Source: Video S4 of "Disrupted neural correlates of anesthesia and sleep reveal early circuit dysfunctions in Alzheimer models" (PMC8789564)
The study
The authors record activity of hippocampal CA1 neurons in wild-type mice and in mice carrying familial Alzheimer's mutations, aged 4-5 months, across wakefulness, sleep and anesthesia.

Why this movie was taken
It shows an APP/PS1 mouse under deep isoflurane anesthesia (1.5%), filmed after the burst-suppression rate had stabilized; a companion movie shows a wild-type mouse. Excitatory CA1 neurons express the calcium sensor GCaMP6f (brighter when calcium rises, a proxy for spiking), imaged at 10 Hz with a miniature one-photon microscope through an implanted lens. Upper left: raw fluorescence. Upper right: the same recording after CNMF-E denoising and scaling, with detected cells and their calcium transients in red. Bottom: raster of calcium transients from the same cells (unit number, axis 0-500, against time in minutes); the white arrow marks the frame being shown. The printed axis reads about 0 min at the arrow in the first frame and 1.5 min in the last. No scale bar.

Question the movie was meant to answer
What does the activity of the CA1 population look like, in individual cells and over time, in an APP/PS1 mouse under deep anesthesia?

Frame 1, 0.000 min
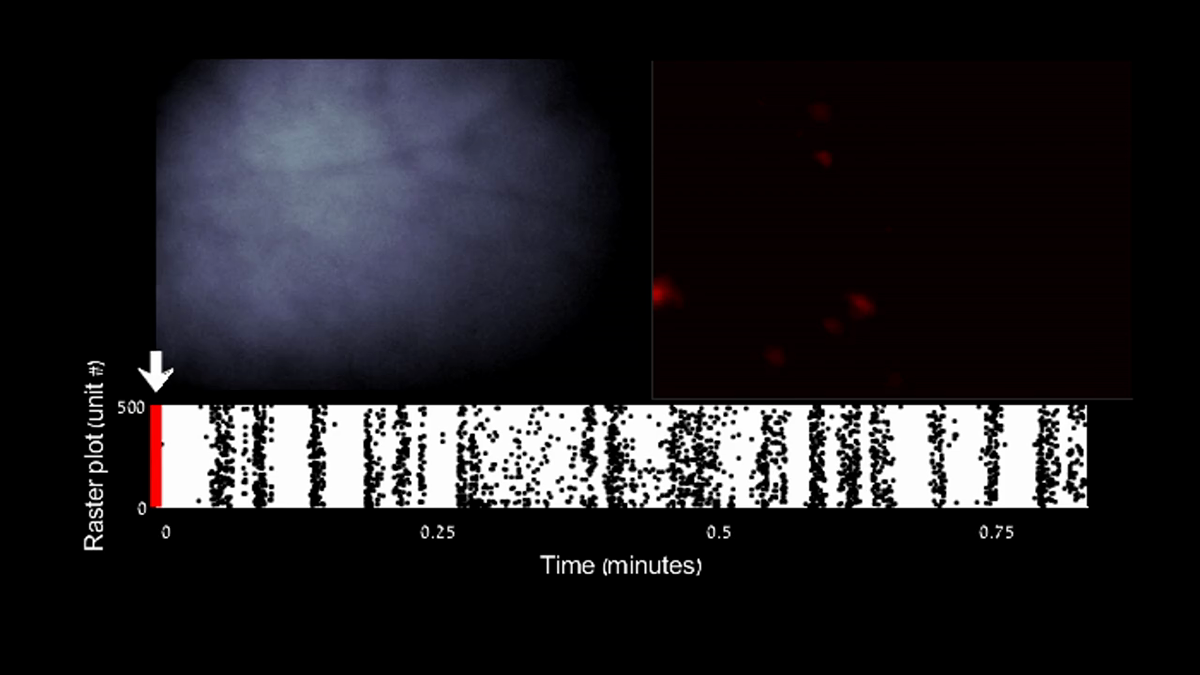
CA1 is a sheet of excitatory pyramidal neurons driven mainly by CA3 and entorhinal cortex and restrained by local interneurons. In awake animals its cells typically fire sparsely, with different subsets active at different moments. Isoflurane strengthens GABA-A inhibition, opens potassium leak channels and weakens transmitter release; at deep doses, forebrain networks enter burst suppression, with near silence broken by brief collective discharges. The experiment asks how CA1 behaves in this state when amyloid-producing APP/PS1 mutations may have shifted its balance toward excitation.

At this moment the population is in a quiet gap. Only about half a dozen cells, scattered and mostly dim, carry a calcium signal, and the raster is almost empty beside the arrow. Because GCaMP6f outlasts the spikes that trigger it, some of that glow could be left from earlier firing. The raw view is mostly diffuse, out-of-focus fluorescence crossed by vessel shadows, so it says little about single cells.

The raster already shows what follows: within about 3 s, transients cluster into narrow bands that draw on cells from the whole range of unit numbers, without necessarily including every cell, separated by gaps, with a more scattered stretch near 0.3 min. The circuit is therefore not silenced, and its activity is strongly synchronized. Whether the mutations contribute requires the wild-type comparison.

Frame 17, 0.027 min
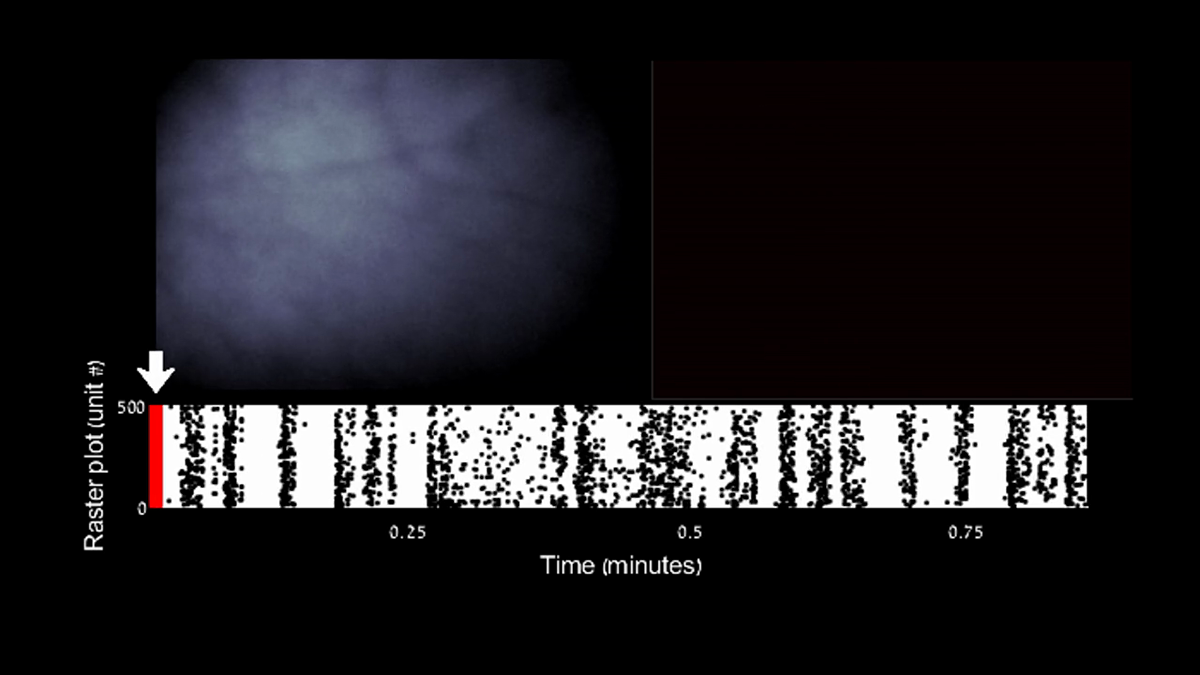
CA1 falls from near silence to complete detectable silence over these 1.6 s. The cells that were glowing fade almost entirely within about 0.3 s, and one other dim cell appears briefly at that point. Another isolated signal follows at about 0.8 s, and then no cell rises above background. A loss this fast fits GCaMP6f decaying after spikes that had already stopped, supporting the idea that some of the earlier glow was residual. The weak isolated signals suggest that a few cells can still fire alone without recruiting the rest.

The whole population probably sits below threshold, held there by isoflurane's added inhibition, potassium leak and weakened synaptic input. Denoising and scaling may also hide single spikes, so absence of signal is not proof that no cell fires. The pause looks temporary: the raster places the next population-wide band only about 1–2 s ahead. The cells therefore seem to be waiting for a shared drive, or recovering from an earlier discharge, rather than being permanently disabled.

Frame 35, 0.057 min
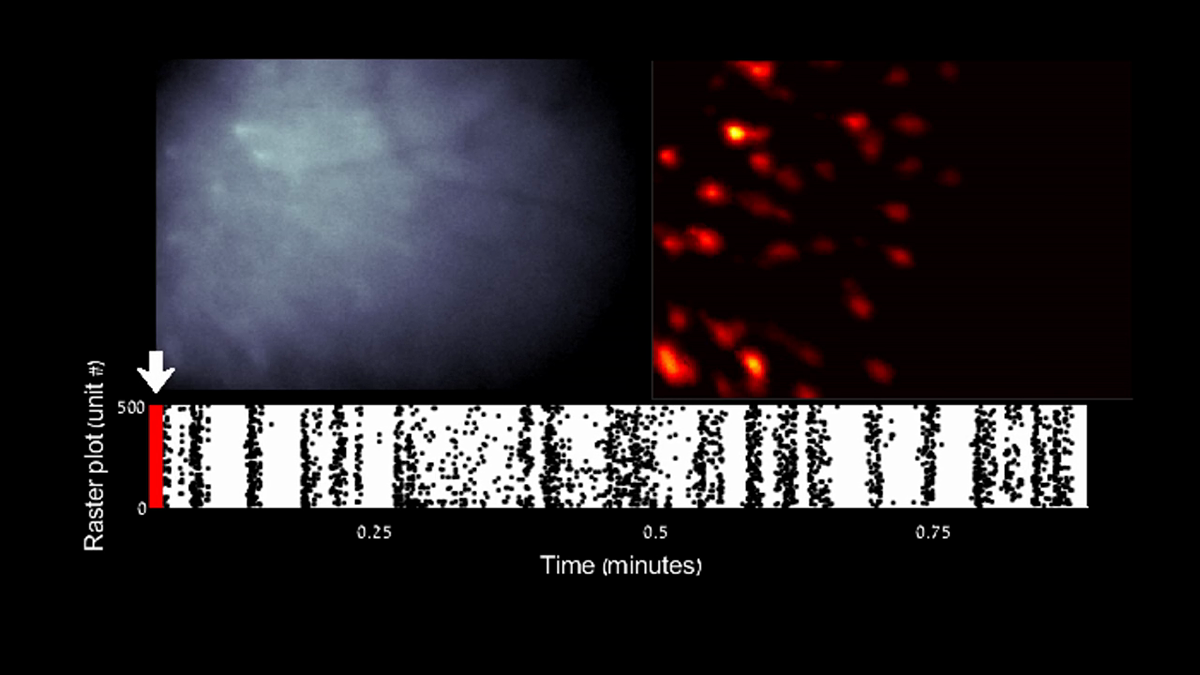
CA1 breaks out of silence into a collective discharge, the first burst in this movie. The gap lasts another 1.4 s, broken only by three faint single cells. Then roughly a dozen cells appear together, most dim and a few moderately bright, and 0.4 s later nearly 40 glow, several brightly. The first cells to appear are dim or fading while others flare, so recruitment is staggered over a few hundred milliseconds rather than simultaneous. The raw fluorescence also brightens broadly, consistent with calcium rising in neuropil and out-of-focus cells.

Active cells are scattered, with no clear wavefront spreading from neighbour to neighbour. That suggests a shared volley, probably from CA3 or entorhinal cortex, reaching cells with different excitability. A fast wave could still be missed at 10 Hz: in rat neocortex, isoflurane bursts start at a focus and cross the cortex typically within 100 ms [PMC7835516]. Isoflurane's suppression can therefore be overcome abruptly, yet only a fraction of the cells is lit at this moment.

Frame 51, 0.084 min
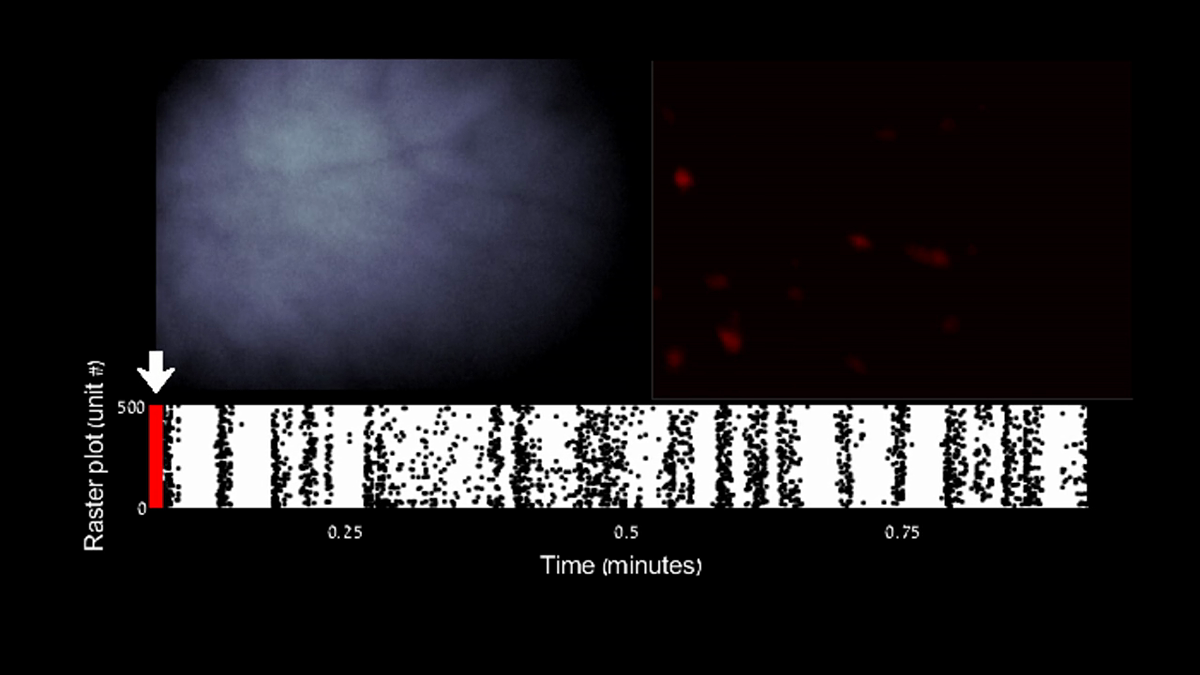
CA1's collective discharge runs its course and largely collapses, but it passes through different cells before ending. Over the first half second some early cells fade while others flare, including a new group of neighbours that had been dark or dim. Few stay bright throughout: about 70 cells join at some point, roughly twice as many as any instant shows, though still only about a quarter of the cells that can be told apart. Nearly all of them give a single calcium transient, each at its own moment. This turnover suggests that synaptic drive lasts several hundred milliseconds or repeats, rather than arriving as one brief volley.

By about 1.1 s the remaining cells dim together without new recruits, as expected if spiking has stopped and GCaMP6f is decaying. Feedback inhibition prolonged by isoflurane, afterhyperpolarization and depleted synapses probably combine to end it.

About 0.3 s later roughly a dozen cells light weakly, then fade. Some are new, but several had already fired in the discharge, so having just fired does not shut a cell off completely. The drive has not vanished either, but it fails here to recruit the population. Another dense raster band lies within about a second, so the lull should be brief.

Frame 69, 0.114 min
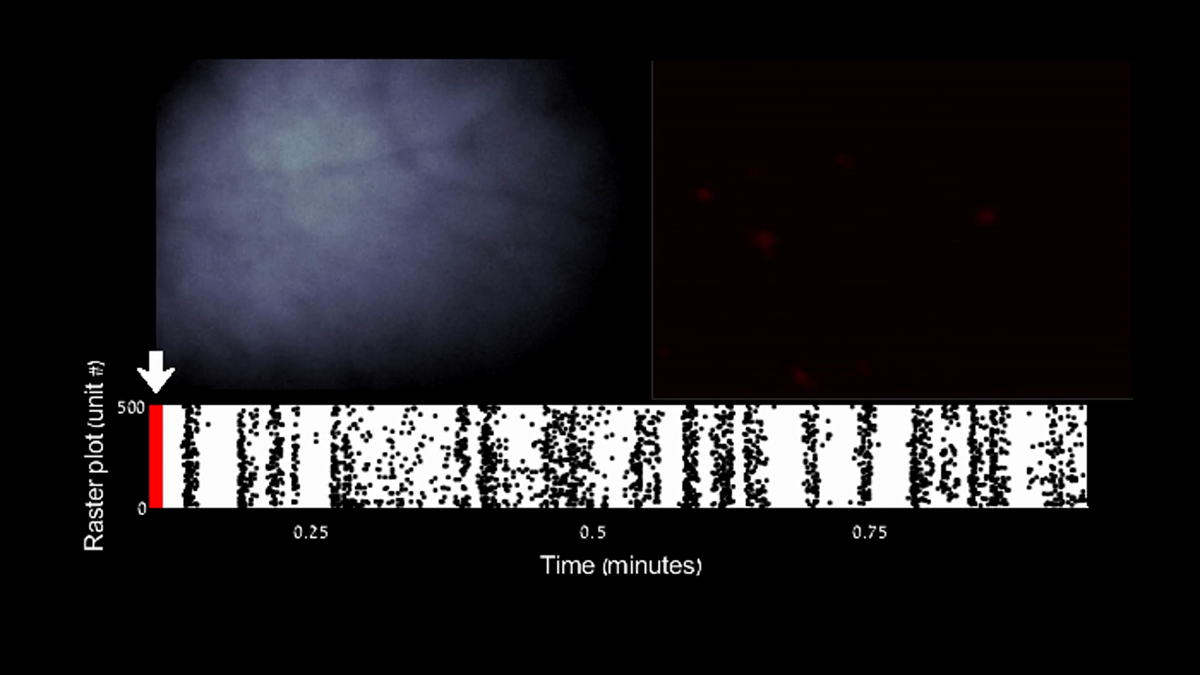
CA1 fires a second collective discharge, sharper and stronger than the first, then returns to near silence, all within 1.8 s. The weakly active set fades almost completely, and 0.3 s later several dozen cells scattered across the field glow, many brightly. The raw fluorescence brightens too, so the burst is not a product of denoising. The brightest cells are mostly not those of the weak set, so that activity probably did not spread locally into this burst; a strong shared volley fits better.

Recruitment is again staggered: as the first cells dim over the next 0.6 s, others flare, including one large central signal and another at the far edge. Then all fade together, and the five or six dim cells left include these late responders, so their glow is probably residual calcium.

Recovery from the first burst took only about a second, so whatever ends a burst wears off quickly. The raster places the next band about 1.5 s ahead.

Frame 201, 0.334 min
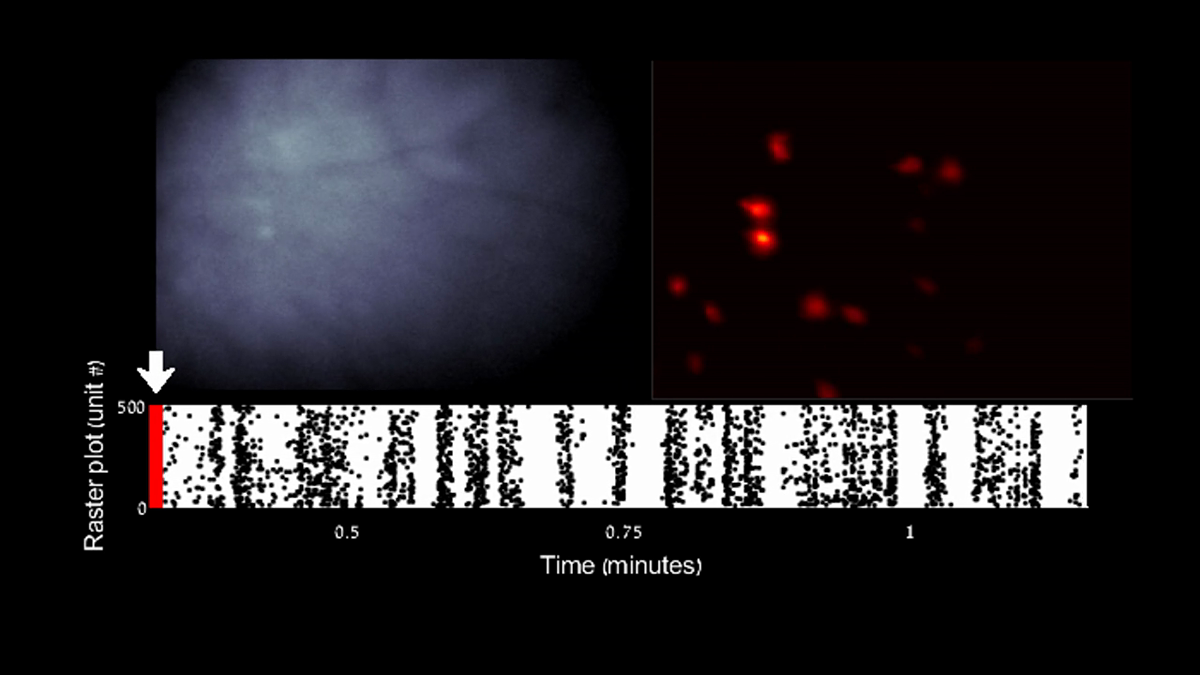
CA1 shifts from bursts separated by near silence to sparse, poorly synchronized firing. Before the change, strong bursts at 0.144 and 0.190 min each light more than 40 cells at once and are followed by silence. A weaker pair comes near 0.22 and 0.24 min, and CA1 is almost silent again until 0.27 min. The next burst flares twice within about a second, with mostly different cells bright the second time, and the raw fluorescence brightens with it.

This one does not end in full silence. Over the next 2 s roughly 5–15 cells glow at any moment, and they are not leftovers of the burst: a lit cell here loses about half its signal every 0.2 s, close to GCaMP6f decay measured in CA1 neurons [PMC5138832]. Two neighbours that were dark 0.8 s earlier now flare, at least one of them visible in the raw view too, while a fading cell brightens again. About a dozen other cells glow more weakly, and the raster stays scattered until dense bands resume about 3 s ahead.

Small groups can therefore fire without igniting the population. Probably weaker, less coordinated input persists, or inhibition stops the burst incompletely. A passing lightening of anesthetic effect is also possible; a mutation effect cannot be judged without wild-type.

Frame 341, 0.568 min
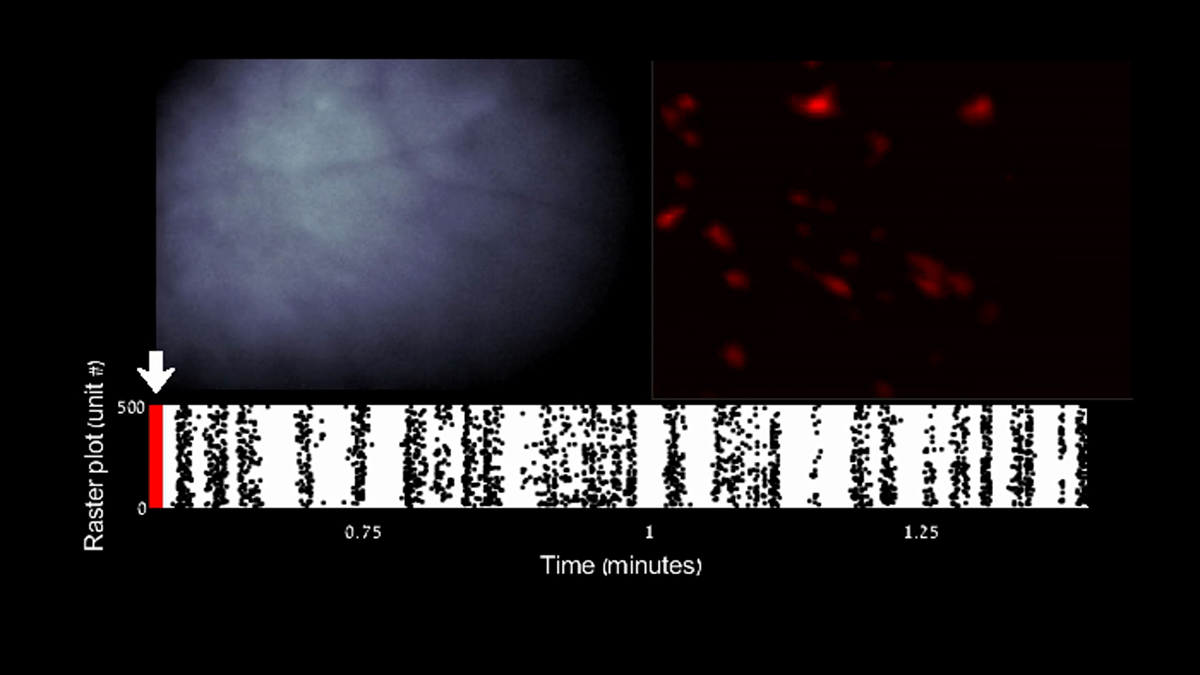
CA1 returns from scattered firing to collective discharges, but these now vary widely in length and strength. Two short bursts come first, at 0.39 and 0.41 min, the second giving the brightest raw fluorescence so far. A broad discharge follows from 0.46 to 0.51 min. Only about 40 cells are lit at its busiest moments, with largely different ones bright every 0.8 s, yet over its 3 s about half of all resolvable cells take part, most of them once. This suggests sustained or repeated input passing activity among cells with different thresholds, rather than one volley.

By 0.524 min CA1 is nearly silent except for one strongly active cell, also visible in the raw view, which fires without igniting the population. Another discharge then flares at 0.548 min with about 30 cells, several bright, and again more weakly near 0.565 min in partly different cells, which are now fading. So one discharge can carry a second wave of recruitment before silence returns. The return of strong bands argues against a lasting lightening of anesthesia.

The diffuse raw glow also rises by about a tenth at the field's centre as scattered firing gives way to bursts, and it is still raised now. It could reflect activity in neuropil and out-of-focus cells, but blood volume or illumination could do the same.

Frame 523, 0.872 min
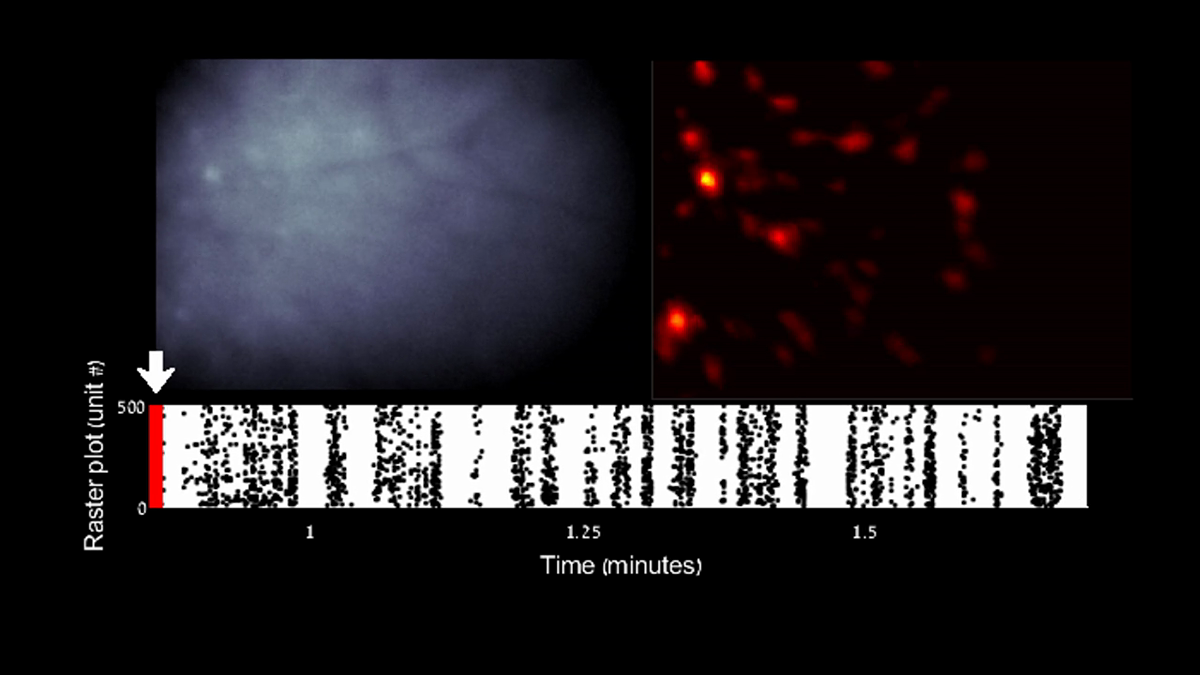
CA1 stays in burst suppression: over these 18 s it discharges about nine times, roughly once every 2 s, so the pattern is stable although burst strength keeps changing. One moderate event gives way to no detectable activity within 0.8 s. After a pause with only two dim cells, several dozen scattered cells flare near 0.80 min and the raw fluorescence brightens. That burst fades within 0.8 s, a weaker event recruits about two to three dozen cells near 0.822 min, and near silence returns.

The interval closes with a pair of full discharges, at 0.849 and 0.868 min, separated by a dip of about half a second in which only a handful of cells still glow. Each lights more than 40 cells. Of about 66 cells in the second, 13 had joined the first, close to the 15 expected if the two sets were unrelated. Cells that have just fired are thus neither excluded nor favoured, and a full burst can follow another within about a second. Lingering afterhyperpolarization or synaptic depression may still weaken some events, but varying input must matter too. The brightest cell now stands out in the raw view, so it probably fired an intense spike burst.

Scattered firing returns within about 2 s on the raster, so that mode recurs under unchanged anesthetic, making momentary lightening a less likely cause.

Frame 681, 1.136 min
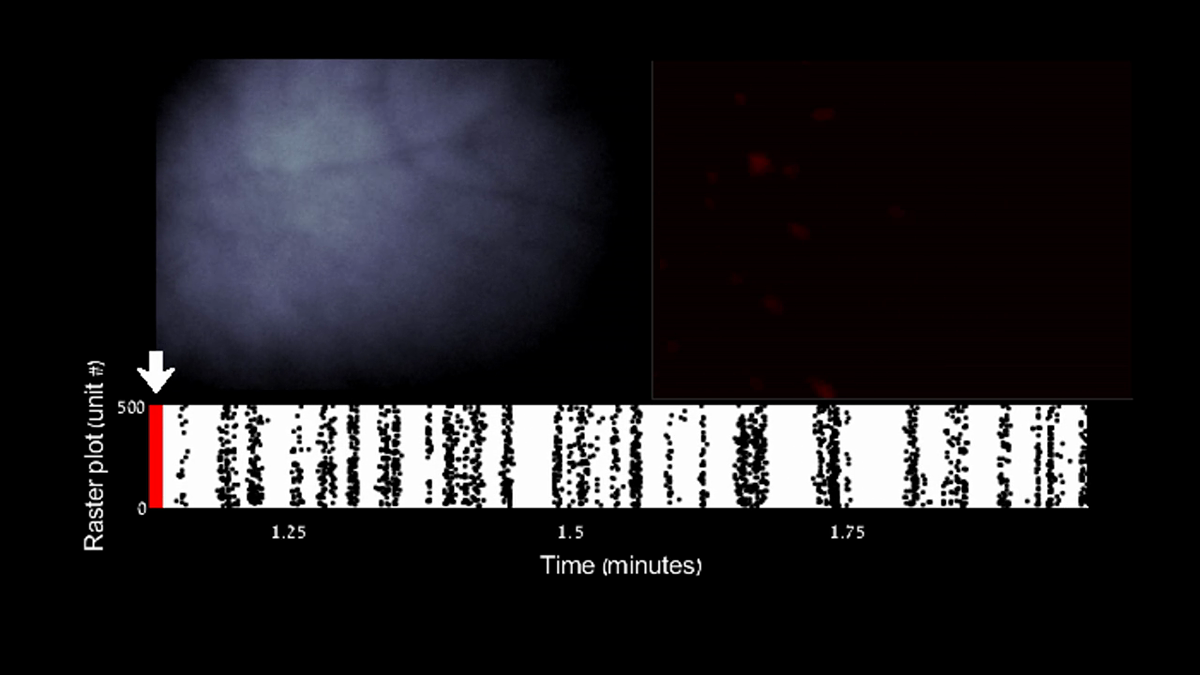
CA1 keeps alternating between collective discharges and scattered firing, and here the two modes join. A scattered stretch of nearly 6 s, with small groups flickering on and off, ends in a denser band near 1.0 min. After more than a second of silence, several dozen cells flare near 1.036 min, then fade almost completely within 0.9 s. By contrast, the next discharge, beginning at 1.07 min with about 30 cells, does not stop cleanly. It trails off over about 2.5 s through different groups, swelling once near 1.09 min, until only two to six cells are active. A strong burst then erupts at 1.122 min and also shows in the raw view.

Activity was declining, not building, before that burst, and most of its brightest cells had been dark 0.9 s earlier. A fresh shared volley therefore probably recruited them; gradual build-up within the visible network fits poorly. Active cells are not consistently closer together than the layout of cells would predict, so there is little sign of local subgroups driving the burst.

About ten dim cells remain, each at roughly half its brightness of 0.2 s earlier, so their glow is probably all residual calcium. Because trailing activity can precede a strong discharge, incomplete recovery alone cannot explain burst strength; varying input or inhibition probably matters too.

